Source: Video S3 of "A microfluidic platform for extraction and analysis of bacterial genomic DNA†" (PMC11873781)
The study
The authors build a PDMS/glass chip with on-chip valves. Bacillus subtilis spheroplasts (cells whose wall was digested with lysozyme, replication arrested beforehand) are held in individual microchambers so that their chromosomal DNA can be studied there.

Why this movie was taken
It follows trapped spheroplasts while lysis buffer containing the surfactant IGEPAL (5% or 0.2%; which one is unsure) runs through a neighbouring filling channel. Red is Sytox Orange, an intercalating DNA dye, shown on a pale background; stronger red should mean more dye signal. Spinning disk confocal, 100x objective. Two round chambers of a linear array are seen, one above the other, each 16 to 20 µm across and 1.6 µm high. By the chip design, the wider channel (left) should be the input and the very narrow one (right) the exhaust. Frame interval is not stated; there is no clock or scale bar, and many frames are repeats.

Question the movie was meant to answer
What happens to the labelled DNA in each chamber over time, in extent, shape and position?

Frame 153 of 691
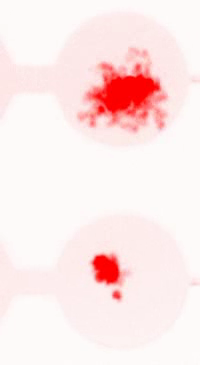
The surfactant is breaking open wall-less *Bacillus subtilis* cells one at a time, so the two chambers are at different stages. In the intact cell, a circular chromosome of about 4.2 million base pairs, well over a millimetre in contour, is folded into a micrometre-scale nucleoid by supercoiling, DNA-binding proteins, SMC complexes and cytoplasmic crowding. With the wall gone, only the membrane holds this together. At the start the upper chamber held one weakly stained body about 2 µm wide with several denser patches, and the lower chamber two fainter bodies about a sixth of the chamber's width apart, probably two spheroplasts.

The upper body burst between frames 17 and 19. Its DNA came out as a crescent on one side, as if through a local tear, and its Sytox Orange signal rose about ninefold within a few frames, probably because the dye now reached the DNA freely. The chromosome has since spread steadily into lobes and loops around a dense core, across roughly two-thirds of the chamber. One lower spheroplast burst the same way between frames 123 and 125 and is now a clump about a fifth of the chamber wide. Its neighbour, the small satellite, has not burst: it keeps its place and size, though its peak signal has doubled, so dye is probably leaking through a weakening membrane. The cores are saturated, hiding their internal folding and DNA content.

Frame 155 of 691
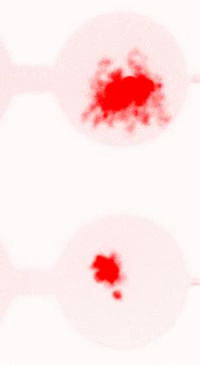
The upper chromosome is rearranging without expanding measurably over this short interval. Its peripheral loops have changed shape on every side: the strands at the top now form an open arch, and those along the bottom have regrouped into separate short projections. The dense core has barely moved, and the total spread is about the same. This is what thermal motion should do to flexible DNA loops anchored in a less mobile centre. The loops shift in different directions, so steady flow toward the exhaust is unlikely to be the main driver. The core probably stays together through remaining supercoils, bound proteins or entanglement, though saturation would hide motion inside it.

The burst lower chromosome remains compact, with only small changes at its edge. The unburst spheroplast beside it holds the same place and size, as expected of a closed body resting on or stuck to the chamber surface.

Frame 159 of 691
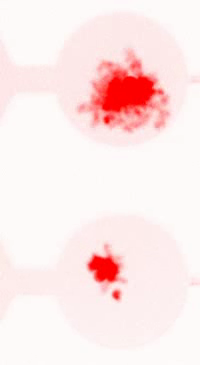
The burst lower chromosome is putting out thin DNA strands: its fringe has sharpened into one narrow projection at the top, another at the side, and a fainter one hanging from the clump beside its neighbour. Its membrane opened some 35 frames earlier, so strands are free to leave, while bound proteins, supercoiling or membrane remnants may still hold the core compact. The clump widens little here, and the strands may retract. The neighbouring spheroplast stays put and unburst. The faint strand leads back to the clump and does not visibly touch it, so nothing suggests a join between the two.

The upper chromosome keeps fluctuating within about the same spread. Its top arch gives way to a single upright strand, while the lower projections merge into a lacy band around a nearly stationary core. One dense spot in that band moves slightly outward and persists as the loops around it change, perhaps a still-condensed segment or a tangle.

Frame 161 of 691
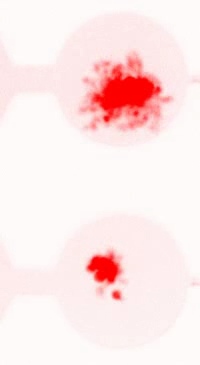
The lower chromosome's strands prove short-lived. The sharp top projection has shrunk to a hazy tuft and the side strand has nearly faded, while the core keeps its size. Individual loops therefore fluctuate outward and fold back, or drift out of the optical section, while any net unpacking is too slow to show between these frames; something still holds most of this DNA compact. The faint strand below the clump now looks like a separate spot, slightly farther from the neighbouring spheroplast. That neighbour has not moved or burst, so the membranes of two cells lying close together in one chamber are failing independently.

The upper chromosome's loops keep reshuffling: its upright strand opens into a broader loop, and new thin extensions reach out on the input side and toward the exhaust. Opposite directions again favour thermal motion over flow. The dense spot in the lower fringe stays put, now visibly bridged to the core, and two other small nodes persist nearby. These are probably locally condensed or tangled segments of the same chromosome.

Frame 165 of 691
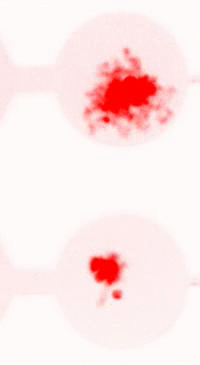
The upper chromosome stays in its half-unpacked state, with mobile loops around a core that neither spreads nor loosens over these few frames. The top loop thins into a strand tipped by a detached-looking spot, outlying loops on the input side draw in, and a ring-like loop opens on the exhaust side. The dense spot in the lower fringe has hardly moved although its bridge to the core has faded. The link may have left the optical section, or the spot may be stuck to the chamber surface. Of the other two nodes, one has moved toward the core and the other is no longer distinct, so they were probably transient overlaps of DNA rather than lasting condensed segments.

The burst lower chromosome remains compact. Its faint separate spot now appears as a thin strand leading back toward the clump, so it was probably part of an extended loop. The clump shifts very slightly toward the exhaust while the unburst spheroplast beside it stays where it was, as two separate bodies would.

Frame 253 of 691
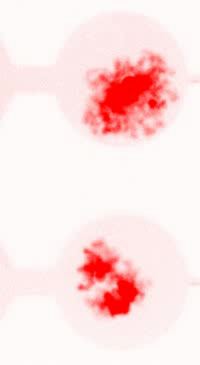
The second spheroplast in the lower chamber bursts. Between frames 189 and 191 the small spot that had stayed intact beside the first clump gives way to a dense crescent of DNA on its exhaust side, and its dye signal rises about eightfold within a few frames. By about frame 205 this new mass is brighter than the older clump. The body had kept its place and size since the start while its stain slowly strengthened, so its membrane probably weakened gradually and then tore. The first clump meanwhile loosens in place, so the two lobes are DNA from two bodies that lysed about 65 frames apart. They touch at times, but contact or overlap explains that as well as a join.

The upper chromosome spreads slowly, from about 35% to 42% of the chamber's area. Its core stops growing near frame 200 and then shrinks slightly, suggesting loops slowly released from it. A dense node emerges at the core's lower edge near frame 195, separates on the exhaust side by about frame 229, and persists while nearby loops reshuffle. It is probably a tangle, a protein-held segment or a supercoiled one; plectonemes show as bright spots on Sytox Orange-stained DNA in single-molecule work (PMC10783501). A second dense spot recurs near the lower wall on the input side.

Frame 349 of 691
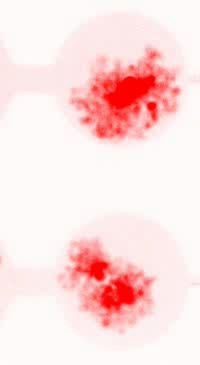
Both chambers' DNA is still unpacking, with loops released from shrinking dense cores into wider, looser coronas. In the lower chamber both lobes have opened: each now has a small core within a broad, fluctuating halo, where before they were mostly dense. Dimming or bleaching alone could shrink the saturated cores but would not widen the halos. The cause is probably loss of bound proteins and supercoiling, perhaps helped by nicks, which excitation light causes in Sytox Orange-stained DNA (PMC10783501). The two cores keep their places across a narrow gap, as expected for chromosomes released at two separate sites, and the upper lobe's loops spread mainly away from its neighbour, perhaps because crowded DNA coils repel each other.

The upper core has thinned most at its input-side end, while the fringe reaches farther toward both input and exhaust. Loops approach the exhaust without visibly entering it, so flow is not evidently drawing DNA out. The dense node persists near its old position while a smaller attached piece swings around it, supporting a condensed or tangled segment rather than chance overlap. The dense spot near the lower wall on the input side recurs until about frame 320 and then loses its sharp outline.

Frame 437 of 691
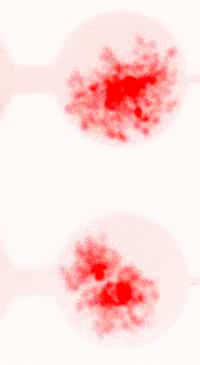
The upper chromosome's core is coming apart into less tightly joined segments. What was a smooth-edged block is now ragged, and a dense piece at its exhaust-side end repeatedly almost separates and then rejoins, like a condensed segment on a flexible link. Loops now reach farther into the formerly empty top of the chamber, so DNA is probably still being paid out from the core as bound proteins and supercoils are lost. The dense node and its small companion have shifted inward, turning about each other while staying paired. That fits two condensed segments of one flexible strand better than a node fixed to the glass.

The lower chamber's cores keep unpacking in place: their dense area falls by about a quarter in this stretch, somewhat more than the upper core's, while the halos widen by about a tenth. A strand from the upper lobe enters the input channel's mouth for a few frames near frames 387 and 430, then withdraws, probably because narrow confinement costs a flexible coil entropy. The gap between the cores persists, as expected if each chromosome stays centred where its own spheroplast burst; mutual repulsion could add to this.

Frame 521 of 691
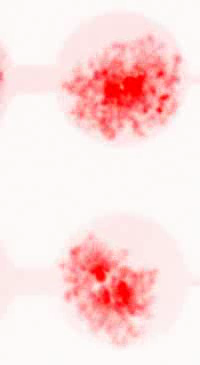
The upper chromosome has passed more DNA from its core into the surrounding loops. The core's exhaust-side arm is gone, leaving two stubby blocks still joined, while the corona is fuller and more even, as expected when bound proteins and supercoils let go segment by segment. The paired dense nodes have moved outward toward the exhaust side, and they merge, separate and turn about each other while staying neighbours. This supports two condensed segments on a flexible link, now on a longer leash from the core. One thicker strand keeps reaching toward the lower wall, perhaps a bundle that is less mobile or lightly stuck.

In the lower chamber, the larger core has split into a main and a smaller dense part, and its loops spread farther toward the chamber's bottom. Loops now fill much of the cleft between the lobes on the input side, so the two chromosomes' coronas probably touch and overlap there. Nothing visibly walls them off, yet the cores remain separate, each near the spot where its spheroplast burst.

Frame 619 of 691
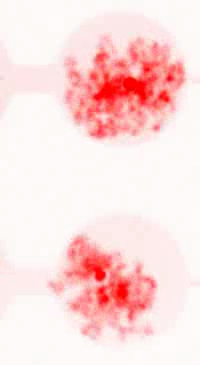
The upper chromosome's remaining core is being drawn out into a chain of condensed segments. The two stubby blocks are now a thinner, bent band lying between the input and exhaust sides, and its arch recurs late in this stretch while the loops around it fluctuate. Loops fill the bottom of the chamber more evenly, but a thicker bundle still recurs at the same place by the lower wall on the input side, so that segment is probably lightly stuck or less mobile. The paired nodes still merge and separate beside the exhaust-side wall, with two other small nodes lasting nearby, probably segments still held by proteins, supercoils or tangles. Loops enter the input channel's mouth near frames 540-560, and a loop tip enters the exhaust mouth near frame 580; both withdraw, so DNA is not visibly being pulled out.

In the lower chamber, the larger lobe's main core has shrunk, while the upper lobe keeps a compact round spot that resists unpacking. Both lobes' cores still lie within about a tenth of the chamber's width of where their spheroplasts sat before bursting, and neither lobe spreads into the empty exhaust side. That favours DNA or membrane remnants stuck to the glass there over repulsion alone.

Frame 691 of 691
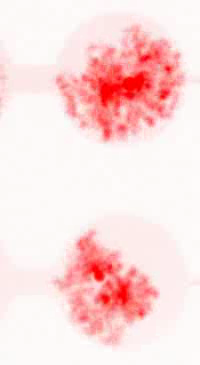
The upper chromosome ends the movie as a broad, mobile corona around a core that is still only partly dismantled. The arch has gone: the core is now two dense blocks linked by a narrow bridge, and its exhaust-side end has tilted upward, so the link probably acts as a flexible hinge. Loops extend farther toward the top on the exhaust side while much of the input-side top stays empty. The paired nodes still merge and separate nearby, consistent with linked segments that remain condensed, and a thick strand by the lower wall stands out again.

In the lower chamber, the larger lobe's main core has become smaller and more ragged, and its loops now fill the bottom and input side almost continuously. The upper lobe's round spot stays compact, perhaps protected by proteins or a tangle. A strand lingers at the input mouth in nearly every frame of this stretch, suggesting tethering or sticking can offset the entropic withdrawal I proposed. The exhaust side remains empty and the total spread has nearly levelled off, so the two chromosomes here are loosened but not free to explore their chamber, probably because each is held near the place where its spheroplast burst.

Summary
The wall-less *Bacillus subtilis* cell held its chromosome compact by membrane confinement, bound proteins, supercoiling and crowding. The movie opens with weakly stained, compact bodies: one in the upper chamber and two in the lower, probably two spheroplasts. The surfactant presumably tears their membranes, and each bursts at its own time: the upper between frames 17 and 19, the lower ones between 123 and 125 and between 189 and 191. Each burst throws out DNA as a clump or crescent to one side, and the dye signal jumps about eightfold or more within a few frames. The small satellite beside the lower clump is simply the spheroplast that burst last. After bursting, loops fluctuate around dense cores and slowly spread. Saturated core area peaks near frame 200 in the upper chamber and 220 to 270 in the lower, then falls by more than half, while coronas widen, as expected if proteins and supercoils release DNA piece by piece. The kymograph along the exhaust side shows upper DNA spreading upward by about frames 206-260, and a dense node present mostly from about 480. All the DNA masses remain in their chambers, still partly condensed.

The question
The movie answers this well in relative terms. In extent, upper DNA covers about 8% of its chamber just after bursting, 34% at frame 153 and 66% at the end; lower DNA covers 8% at 153, 17% soon after the second burst and 46% at the end, rising only slowly from about 400. In shape, compact bodies become dense clumps, then segmented cores within mobile loops. In position, the lower cores stay within about a tenth of the chamber's width of where their spheroplasts sat. Loop tips enter the input and exhaust mouths only slightly: upper visits are brief, but a lower strand stays at the input mouth for most of frames 619-691. Absolute rates, buffer strength and DNA amount stay unanswered, because the frame interval is missing and the cores saturate. Late in the movie the upper signal is about 1.6 times that of both lower masses together, so the upper body probably held several chromosome copies.

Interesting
1. Two spheroplasts side by side in one chamber burst about 65 frames apart, after their stain had slowly strengthened. The timing is certain; the cause is open. Gradual membrane weakening, different size or leftover wall could each set the moment. A membrane dye and a cell-wall stain, with unsaturated imaging, would separate these.

2. Some segments stay condensed amid loose DNA: the upper chromosome's paired nodes, and the lower chamber's round spot (521, 691). They could be protein-bound domains, tangles or supercoiled plectonemes, which appear as bright spots on Sytox Orange-stained DNA (PMC10783501). Persistence is fairly sure, though identity between distant frames is less so. Protease, high salt, a nicking enzyme, or tagged HBsu and SMC could identify what holds them.

3. The lower DNA avoids its chamber's exhaust side to the end, while the upper DNA reaches its own. The lower cores stay close to their burst sites, so sticking of DNA or membrane remnants to the glass seems likeliest; I hold this moderately. Passivating the glass, reversing flow, and measuring core motion against loop motion would test it.

